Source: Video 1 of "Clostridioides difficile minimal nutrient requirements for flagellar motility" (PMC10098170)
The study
The authors wash the flagellated gut bacterium Clostridioides difficile (strain 630 Δerm) out of growth medium, put it in defined mixtures of amino acids and carbohydrates, film it, and measure swimming speed with tracking software.

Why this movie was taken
It is a representative recording from the first test of a defined medium. The bacteria are in PBS with 3.6% polyvinylpyrrolidone, which raises viscoelasticity, plus seven amino acids (methionine, cysteine, isoleucine, tryptophan, proline, leucine, valine) and no glucose. Other videos show a control and glucose without amino acids. Samples were prepared anaerobically, sealed under a cover slip and filmed from 15 min after sealing with a 10× objective at 30 fps. No fluorescent marker is described; the bacteria appear as small light rods on a dark grey background. Single panel; no clock or scale bar visible in the frames supplied. Whether the clip plays at recording speed is not stated.

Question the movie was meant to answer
Do the bacteria swim in this mixture, and if so, how many and how fast?

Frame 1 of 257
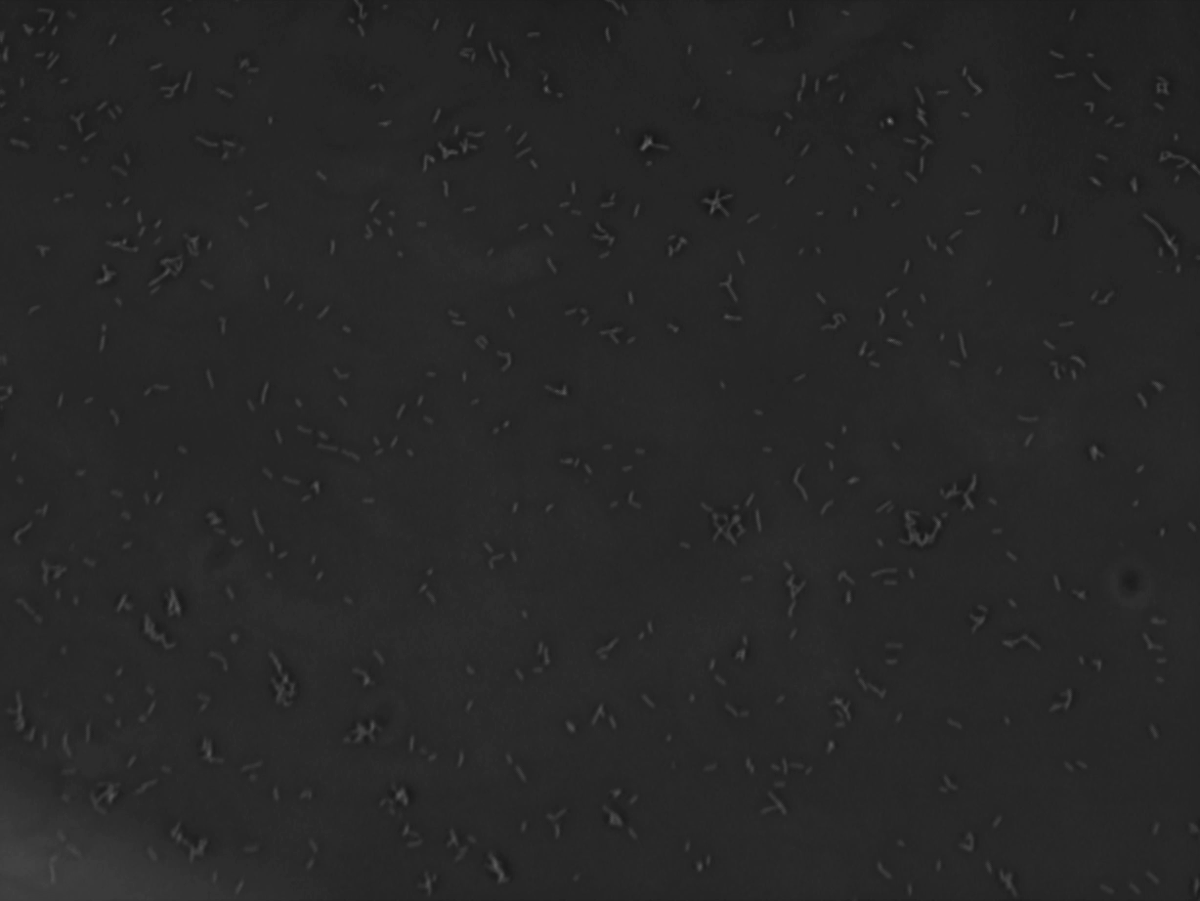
The system is a washed population of *Clostridioides difficile*, an anaerobic gut rod that swims by turning helical flagella spread over its body. Rotary motors in the envelope turn these filaments, powered by ions flowing back into the cell, so swimming continues only while metabolism maintains the ion gradient. In other work, *C. difficile* gains energy from amino acids by Stickland fermentation: leucine, isoleucine and valine can be oxidised, while proline is a favoured electron acceptor. That redox flow helps the membrane Rnf complex pump ions. This mixture supplies both partners without glucose, so the experiment asks whether amino acids alone can keep the motors turning. PVP gives the flagella a more viscoelastic fluid to push against, probably closer to mucus than plain buffer is.

At the start, most cells are dispersed single rods, oriented in many directions. Longer rods and end-to-end pairs or short chains suggest daughters that have not separated after division. Other cells adhere in branched or star-shaped clusters, perhaps formed during washing or through surface contacts; cells held there may be less free to swim. Intact rods do not prove that cells are energised, and one still frame cannot distinguish swimmers from idle cells. Displacement in later frames must decide that.

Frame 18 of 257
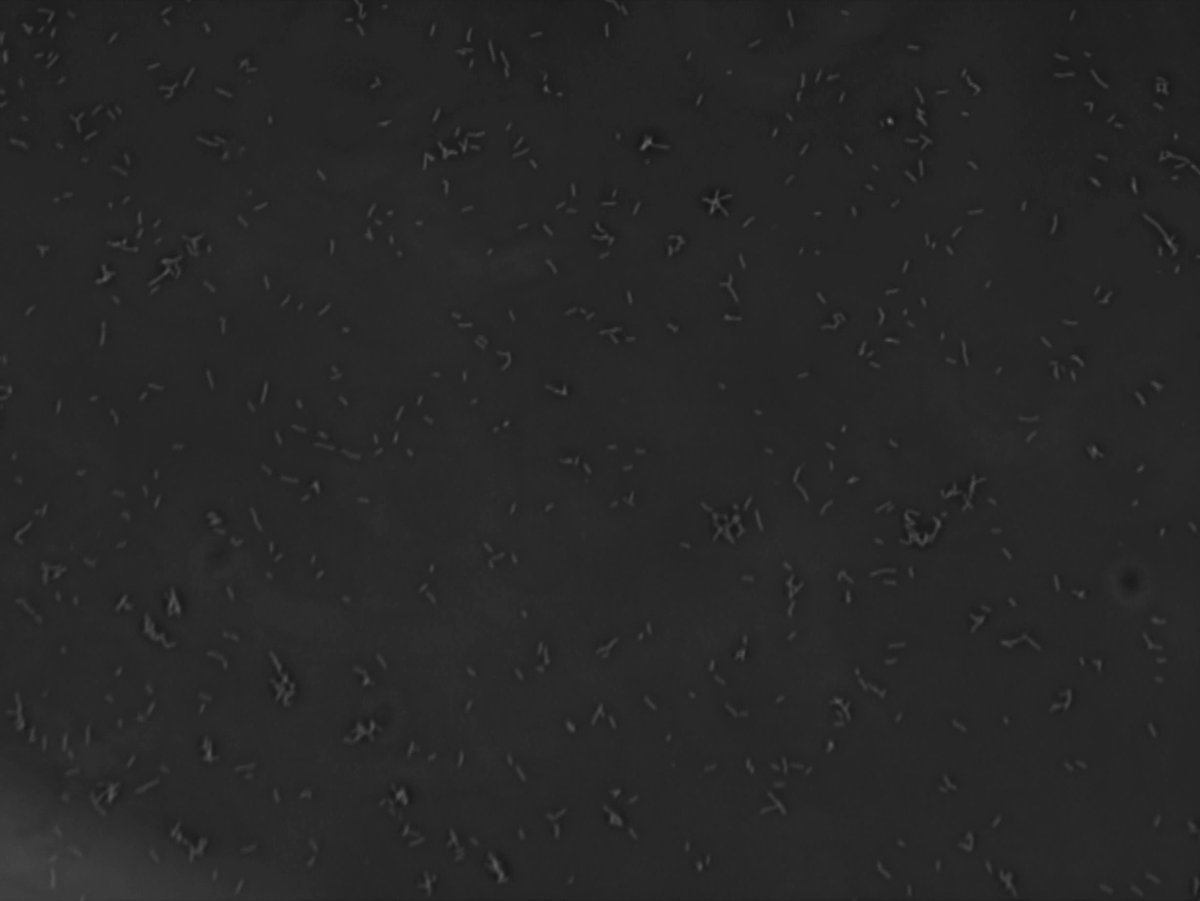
A minority of dispersed rods are now advancing slowly, probably by flagellar propulsion, so at least some cells appear to keep an ion gradient without added glucose. Scattered singles slip forward mostly along their long axes, by roughly half a body length or less. Two neighbouring rods that lay nearly parallel have slid past each other in opposite directions, while the star-shaped and branched clusters hold their places. Bulk flow would carry neighbours the same way, so it does not explain this. Brownian motion could contribute, but axial shifts this large seem too much for rods in a PVP-thickened fluid; continued travel along the same lines would settle it.

Most cells, single or clustered, barely move. They may be stuck to the glass, lack working flagella or be low on energy; immobility alone does not distinguish these. The swimmers' energy could come from the amino acids or from reserves carried over from growth, which only the no-nutrient control can separate.

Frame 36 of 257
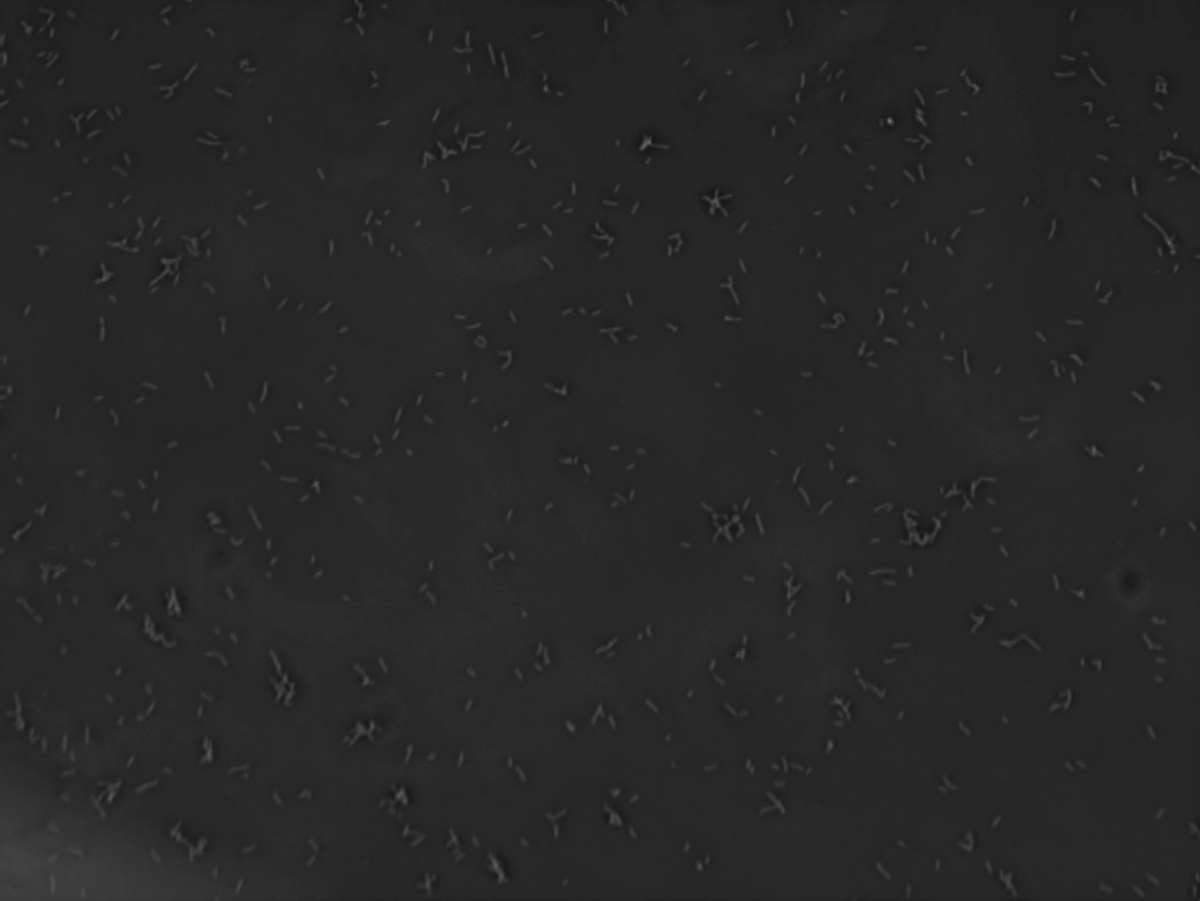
A small set of *C. difficile* rods keeps swimming, and their step-by-step progress along the cell axis favours sustained flagellar thrust over Brownian jiggling. Scattered single cells advance by about half a body length, and several hold their heading throughout. Rods in different parts of the field head opposite ways while attached clusters between them stay fixed, so one shared current cannot explain the whole pattern, although local drift could add to some tracks.

The advance is gradual, without an evident burst, reversal or tumble. Probably the flagella on each moving cell are bundled and turning steadily. Thrust is nearly balanced by drag at this scale, so low speed could mean a modest ion gradient, few working filaments or simply high resistance from the PVP fluid; these frames cannot rank them.

Most cells still make no clear headway. No obvious recruitment of new swimmers appears, so the amino acids are at best accompanied by slow motility in a minority here.

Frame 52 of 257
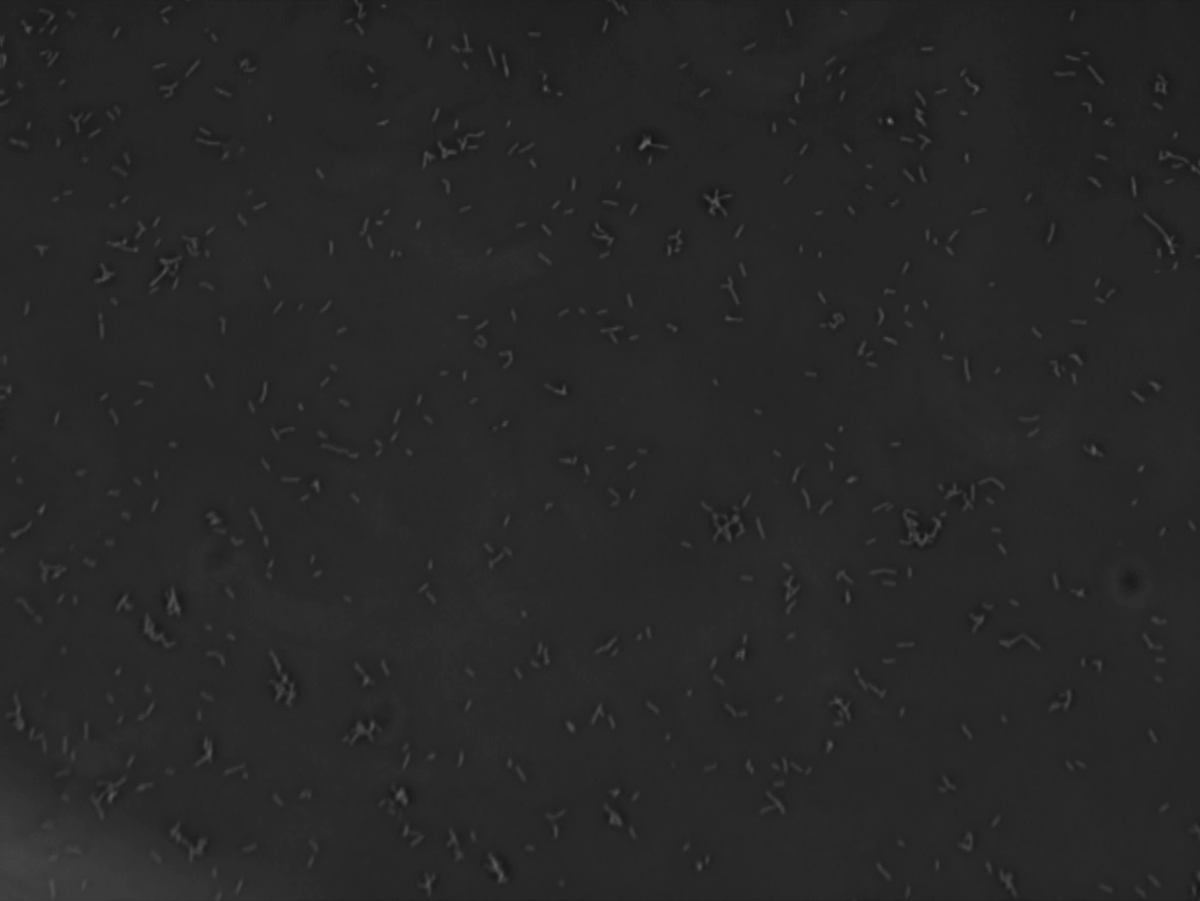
The swimming rods keep up slow, directed propulsion, so their motors are evidently still supplied with an ion gradient. Scattered singles advance another third to half of a body length along their axes over these 16 frames. If the clip runs at recording speed, that is roughly half a second, giving about one body length per second or less. In the lower part of the field, two nearly parallel neighbours slide apart in opposite directions, which again rules out a shared current for that pair.

The progress is gradual and mostly straight, with no clear tumble, so swimming probably remains smooth. In one small group, a rod glides up to a neighbour until they seem to touch; whether they adhere is unclear, as the overlap could be in depth. Star-shaped clusters stay put, consistent with surface or cell-to-cell attachment overcoming any thrust. Very slow swimmers can pass for idle cells over so short an interval, so the active fraction may have been underestimated.

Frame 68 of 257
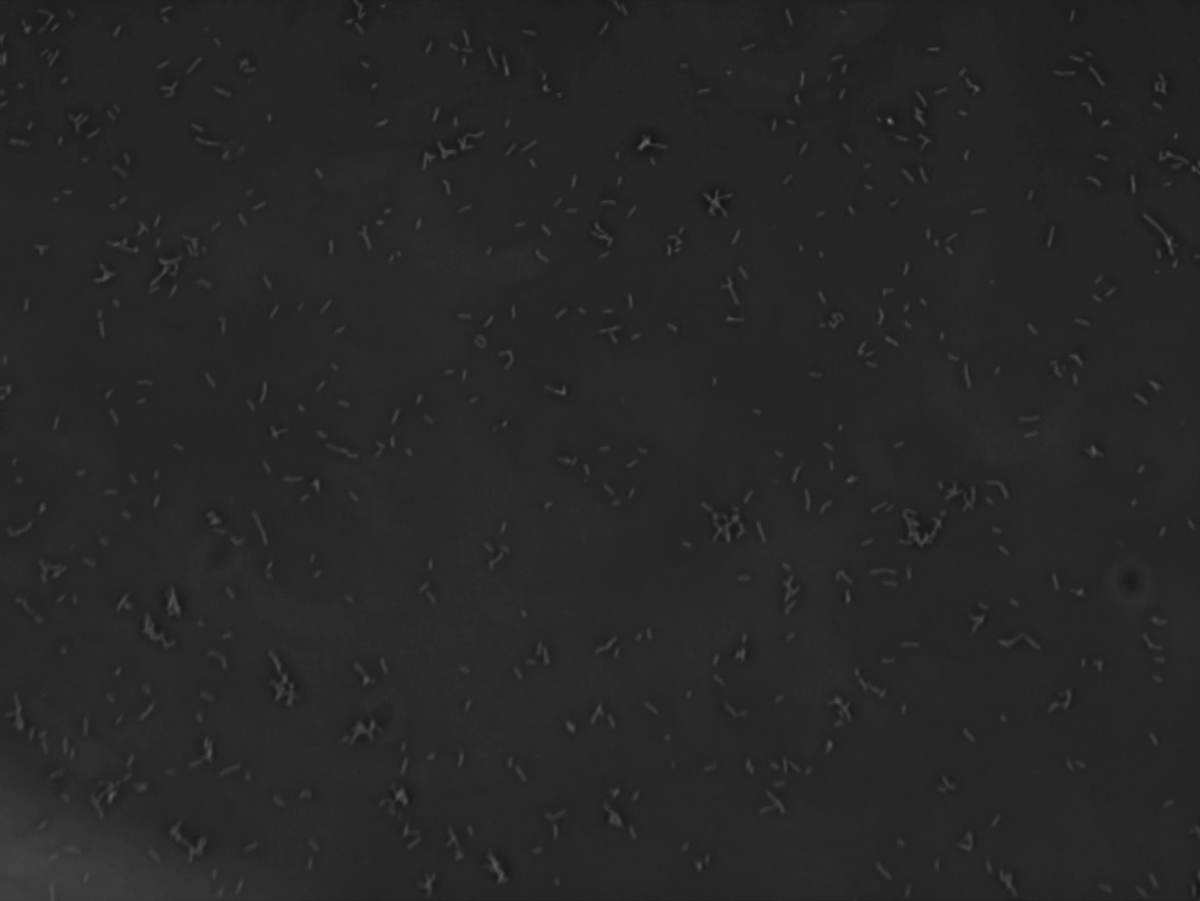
The swimmers maintain their slow pace, so their motors still have enough ion gradient to turn. Scattered single rods gain roughly a third to half a body length along their axes. One short rod travels steadily away from a ring-shaped, probably curled cell or chain that stays put, while on the other side of the field two rods move in nearly opposite directions. A few other rods run to a stop and back up along their own axis without first turning round. That fits earlier work on this strain in PVP, where runs alternate back and forth without a tumble (PMC8333305), so a cell that retraces its path is not necessarily idle.

Beside the large right-hand cluster, a bent pair or short chain swims clear: its trailing end leaves the branch it lay against, a gap opens, and the whole chain turns clockwise while keeping its bend. Unseparated daughters can evidently still produce joint thrust, and a bent body would tend to follow a curved path.

In other bacteria, rotation stops soon after the gradient collapses, so continued swimming implies present ion pumping, but not which fuel pays for it. Most cells and the branched clusters still make no clear headway, and I see no convincing recruitment or slowing.

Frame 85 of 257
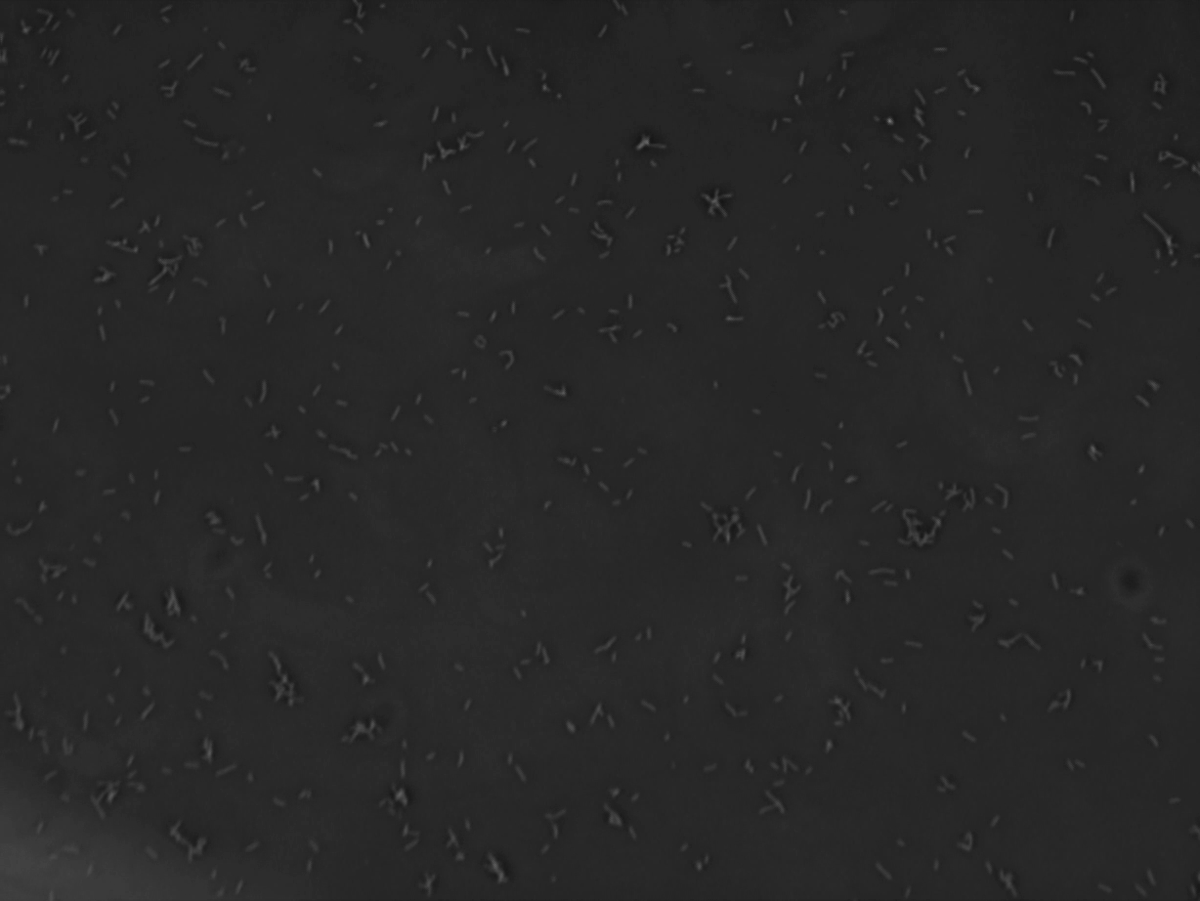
The dispersed *C. difficile* rods are still swimming slowly, and one encounter suggests that contact need not trap them. On the left side of the field, a rod in a T-shaped pair slides across its neighbour until the two form a cross. The mover has therefore not stuck end-on; it is either slipping over the other cell or passing at a slightly different depth, which this view cannot separate.

Other singles gain about a third to half a body length, close to the earlier pace. Below the large cluster on the right, two neighbouring rods draw further apart in opposite directions, which fits independent flagellar thrust better than shared flow.

Many other dispersed singles show smaller shifts, so my earlier "minority" may undercount swimmers among free cells, although Brownian motion or drift could explain the smallest. The star-shaped and branched clusters remain in place, probably because adhesion outweighs any thrust.

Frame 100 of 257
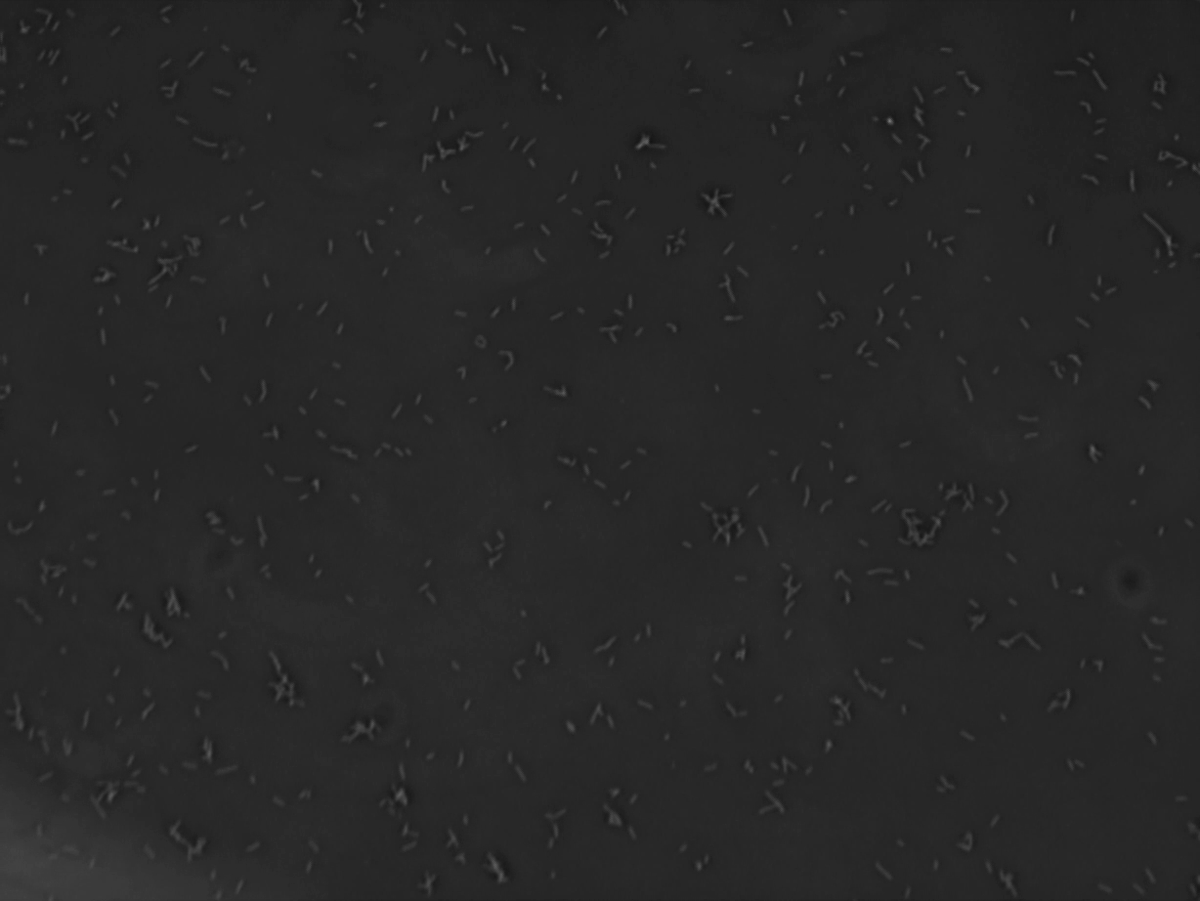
The free *C. difficile* rods are still swimming at about the same slow pace, and one of them has nearly completed its pass over a neighbour. The left-side pair that went from a T to a cross is now an inverted T, because the mover has kept going along its own axis until its trailing end lies over the other rod. That is close to one body length in about 32 frames, in line with the earlier speed estimate. The neighbour is not visibly dragged along, so the two probably do not adhere, either because they touch only lightly or because they lie at different depths.

Elsewhere, a rod swims further from a longer cell or chain at upper left, and just below the ring-shaped cell two rods meet end to end at an angle. Whether these stick is not yet clear. The star-shaped and branched clusters remain fixed, so cells there are probably held by firmer attachment than these brief encounters. Nothing suggests that ion supply to the motors has changed.

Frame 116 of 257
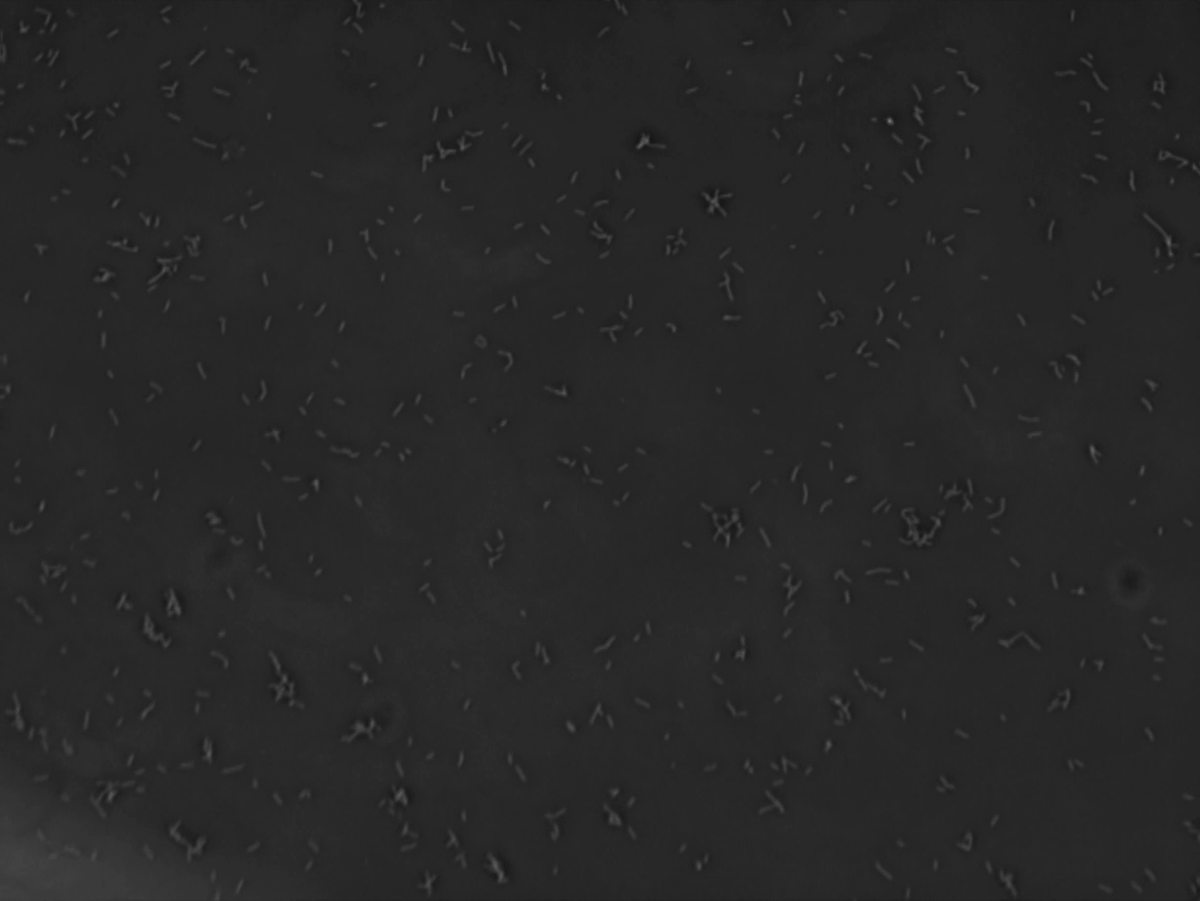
The free *C. difficile* rods keep swimming slowly, and some now turn or back up as well as advance. On the right side, two rods with similar orientation move opposite ways along their axes by roughly a third of a body length, while other singles make similar small gains, so ion supply to the motors shows no sign of failing.

The crossing pair on the left shows a change of direction. The mover, which had almost passed its neighbour, stops soon after the start of the interval and then backs up along its own axis until the two again form a cross. Reversal of the flagellar motors would do this, as in the back-and-forth runs described for this species in PVP (PMC8333305); a brief snag on the neighbour could have helped to stop it.

Also on the left, an isolated rod tilts steeply away from its earlier heading over a small forward shift, and another near mid-field reorients similarly. Neither makes an abrupt tumble. Uneven thrust, drag from the nearby glass or rotational Brownian motion could each cause this.

The bent pair or chain beside the large right-hand cluster keeps its bend and swings further clockwise, well clear of the cluster, so unseparated cells can still be propelled and their shape probably curves the path. The star-shaped and branched clusters stay fixed.

